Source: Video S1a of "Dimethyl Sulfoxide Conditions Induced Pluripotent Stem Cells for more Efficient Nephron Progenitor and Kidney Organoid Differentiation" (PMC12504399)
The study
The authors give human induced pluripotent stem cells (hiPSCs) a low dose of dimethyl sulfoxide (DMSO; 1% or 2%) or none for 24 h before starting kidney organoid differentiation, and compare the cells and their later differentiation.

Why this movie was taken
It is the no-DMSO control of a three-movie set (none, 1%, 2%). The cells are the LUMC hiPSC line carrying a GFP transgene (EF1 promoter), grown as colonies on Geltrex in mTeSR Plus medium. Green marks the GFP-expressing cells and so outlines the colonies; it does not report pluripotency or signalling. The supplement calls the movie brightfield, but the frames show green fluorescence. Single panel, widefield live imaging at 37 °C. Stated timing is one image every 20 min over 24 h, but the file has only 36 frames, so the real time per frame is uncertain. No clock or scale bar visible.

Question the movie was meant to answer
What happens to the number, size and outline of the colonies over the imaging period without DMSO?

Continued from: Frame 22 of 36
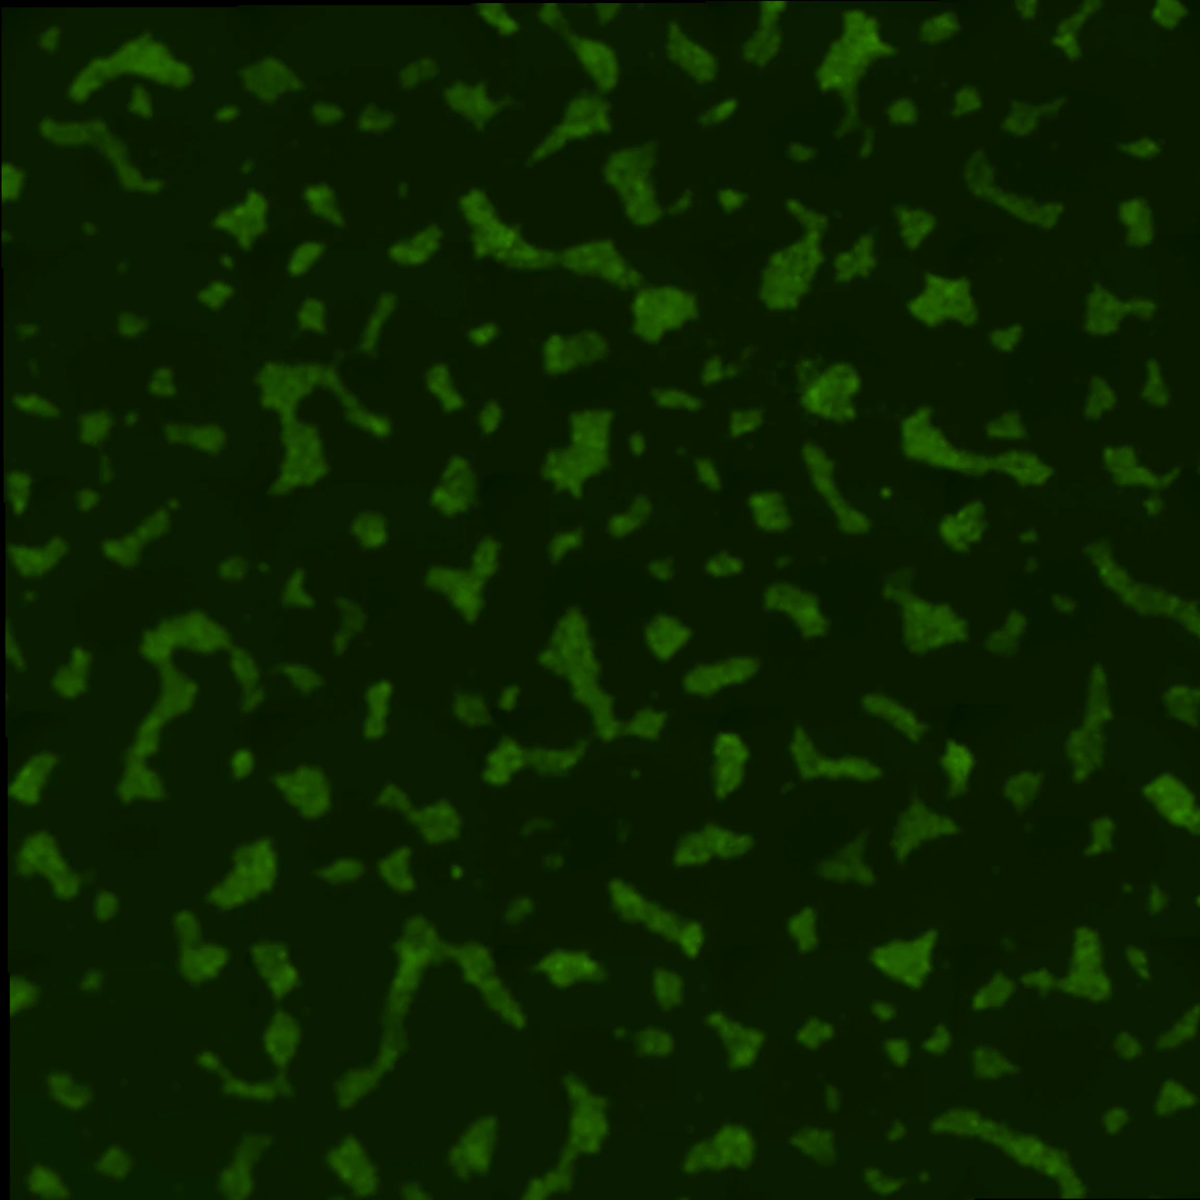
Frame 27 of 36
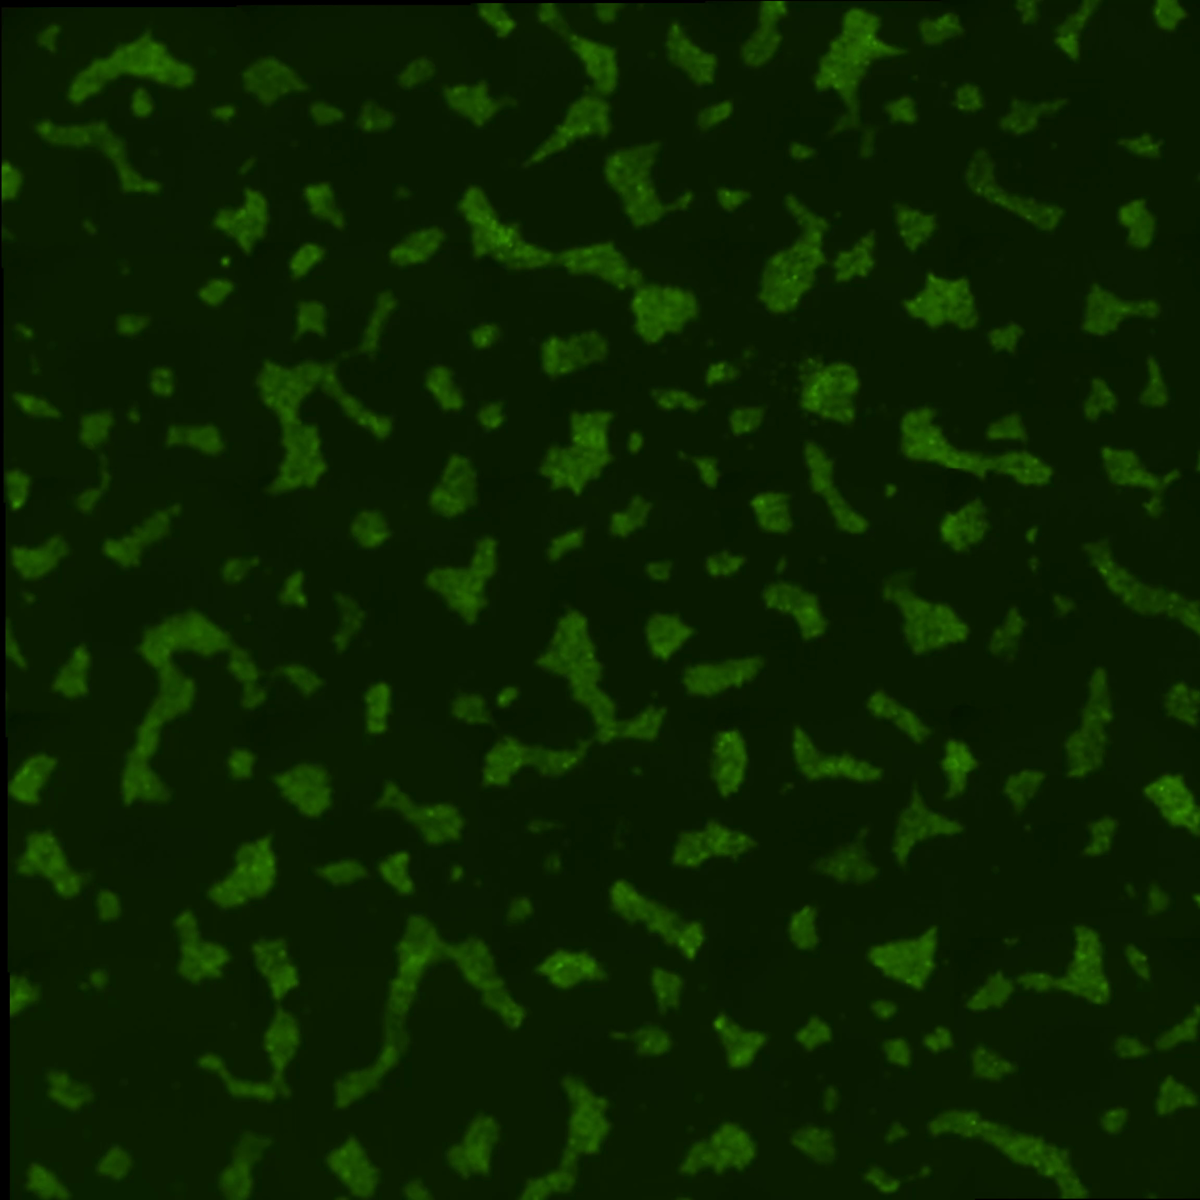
The islands hold and strengthen the contacts they have made and add a few more, so fusion continues slowly. The three-part chain in the lower left still hangs together through its thin bridges, which suggests that its cell-cell junctions can bear some tension. Near the centre, the foot of a large triangular island, already joined to a satellite, becomes linked by a thin bridge to the elongated island beside it, uniting two of the larger colonies. At the left edge, two tiny islands appear to have joined into one curved strand. Above centre, a small satellite now looks linked to the large island beside it by a narrow process, probably edge cells reaching across bare matrix. These links persist in a sharper view, so blur is unlikely to have created them.

The sharper view also shows that the star-like corners and inward-curving edges are real, supporting local anchorage with tension between the anchors. The typical island gains about 5% in area and total GFP rises a little more, so growth continues alongside fusion; no sizeable island disappears. Some specks are again visible around the debris-strewn colony, fewer than early on, so they were only partly cleared; the colony itself remains attached, with no sign that death is spreading to its neighbours.

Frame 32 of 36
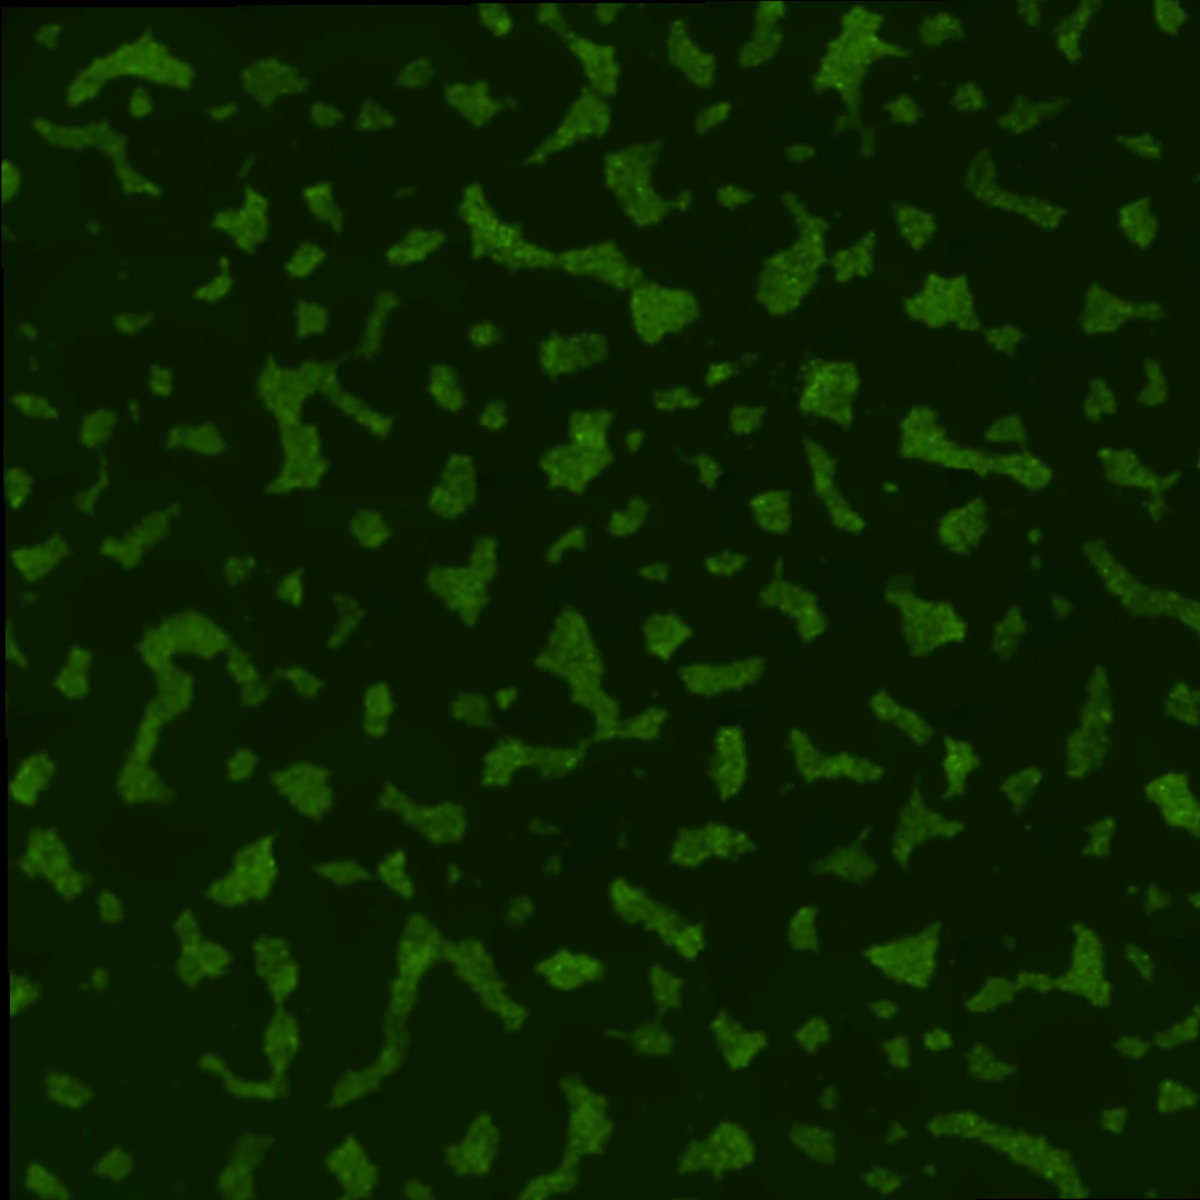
Edge cells are again reaching across bare matrix, so islands gain several new narrow contacts while older ones hold. Low in the culture, a small island and the one just above it become linked by a thin strand. At the lower right, a separate island joins the stalk of its larger neighbour, and right of the upper centre a star-shaped island's corner meets its satellite. Both ends of the interval are fairly sharp, so blur is unlikely to explain these links; E-cadherin junctions probably follow such contacts, though they are not labelled here.

Not every protrusion finds a partner: an island right of centre sends a spike into open matrix, as expected if edge cells extend lamellipodia before any contact. The lower-left chain still holds, and a two-lobed island left of centre thickens at its waist. The typical island also spreads by about 7%, with total GFP rising in step, so islands close gaps partly by growing toward one another. No sizeable island is lost, so fusion still best explains a falling colony number. The debris-strewn colony stays attached.

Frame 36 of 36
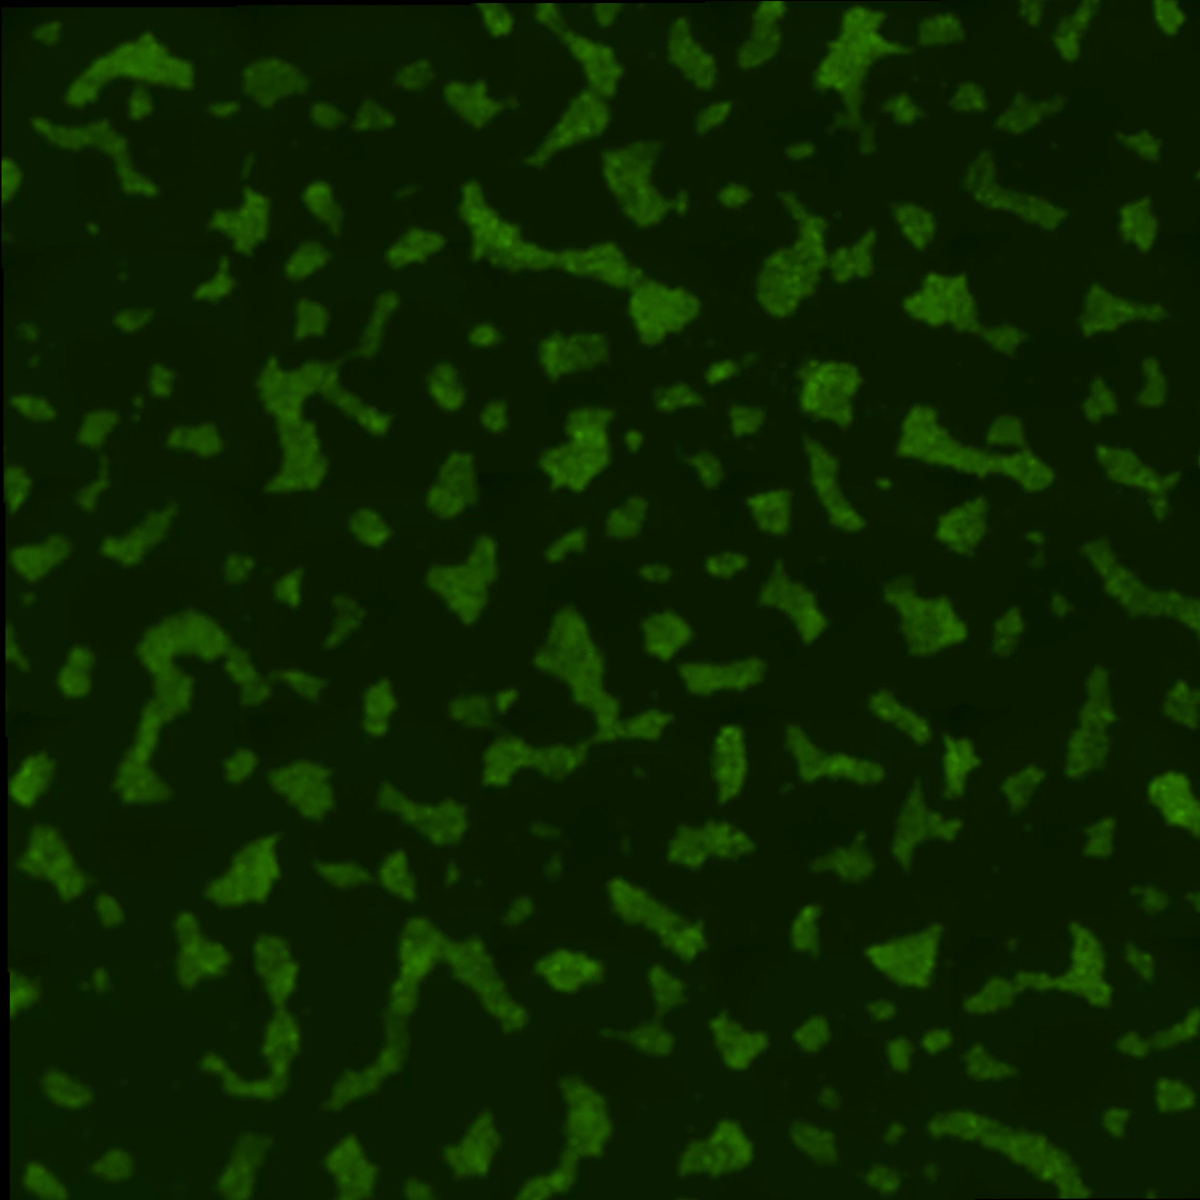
The islands end the movie consolidating links and advancing their edges, and they are still growing: covered area and total GFP each rise by about 6% in this short interval. The star-shaped island right of upper centre now joins its satellite through a broader neck, so that contact held and widened, as expected when cells follow the first protrusion and extend the junction. At the lower right margin, two neighbouring islands appear to run together as one strand, though slightly softer focus makes this less certain. The island that sent a spike into open matrix has broadened behind it into a tapered point, which suggests neighbouring cells are moving or spreading into the protrusion. The lower-left chain also holds.

Over the whole movie, these likely untreated hiPSC colonies become about 15% fewer through fusion, while the area they cover rises by roughly half. Nearly every island that stayed separate also enlarged, typically by about half, so growth does not depend on merging. Total GFP rises by a similar or slightly larger factor, which fits proliferation together with spreading, although brighter GFP per cell could add to it and divisions are not resolved. Outlines simplify at necks and notches but stay angular. No sizeable colony is lost, including the debris-strewn one.

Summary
Human iPSCs live as adherent epithelial islands. Cell-cell junctions bind neighbours, integrins anchor cells to Geltrex, and edge protrusions work against actomyosin tension; hPSC colonies elsewhere are ringed by contractile actin tied to large edge adhesions (PMC6802214). None of these molecules is labelled here, so the mechanisms come from other work. At frame 1, well over a hundred separate, spiky islands leave much of the matrix bare. They first draw in slightly (frames 1–3), then spread. By frame 7 outlines are blockier, partly through defocus and partly through real remodelling. From frame 12, neighbours increasingly join. By frames 17–27, several joined islands lose their notches, a thin-bridged chain forms in the lower left, and two of the larger central islands become linked. By frames 32–36, new links form and some broaden, while many islands stay angular with inward-curving sides. Islands hardly move, and no sizeable one is lost, but nearly all enlarge: covered area rises from about 12–13% to 18–19% of the field, and total GFP rises by about 55%. Growth, spreading and fusion therefore act together. Timing is uncertain: 36 frames span about 12 h at 20 min each, or about 24 h at 40 min each.

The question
In this likely no-DMSO control, colony number falls by about 15% because neighbours fuse, and no sizeable colony disappears. Colonies become larger both by fusing and by growing: those that never merged typically gain about half their starting area. Outlines lose notches and fine spikes but stay angular, and fusion also creates branched, chain-like shapes. Frames 4 and 35 are similarly sharp and show the growth fairly; frame 27 is sharp enough to confirm that bridges and concave edges are not just blur. The movie answers the question well in direction and approximate size, but thin bridges make the count depend on where one draws the edge, and uncertain timing prevents a firm growth rate. In the companion movies, probably 1% and 2% DMSO, covered area first falls, more strongly in the third movie of the set, as islands round up, then partly or wholly recovers, and island number barely changes. Early retraction is thus slight here, and steady spreading with fusion marks the control. Condition labels are inferred from file order, with one field each.

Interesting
1. Islands often join through narrow protrusions before the contact widens (frames 17–36). Edge cells might sense neighbours through secreted cues or matrix strain, or simply meet by chance as islands grow. The sequence is fairly certain, guidance is not. Comparing protrusion angles with randomised neighbour positions, then inhibiting Rac or myosin, would test it.

2. Total GFP climbs by about 8% every five frames from frame 7 onward, while area climbs less evenly, hardly at all over frames 12–17. Cell mass may grow steadily while islands alternate between packing or thickening and spreading, or GFP per cell may rise. At this rate GFP would double in about 45 frames: 15 h at 20 min or 30 h at 40 min per frame. A human ES cell study took 16–18 h as a typical cell cycle (PMC6814789), but this cannot settle the timing. I am confident of the rise and unsure of the cause. Nuclear tracking with confocal height measurements would separate these.

3. One island above centre has a brighter and a dimmer half from frame 1 to the end, and the contrast strengthens as the brighter half draws into a compact band. It may have formed from clumps with different GFP expression whose cells mix little, which would suit partial transgene silencing, or the bright half may be thickening. A larger island below it, whose upper lobe starts dimmer and ends brighter than the lower, favours local crowding there. My confidence is low. Z-stacks, GFP staining normalised to nuclei and two-colour mixing of clumps would test this.

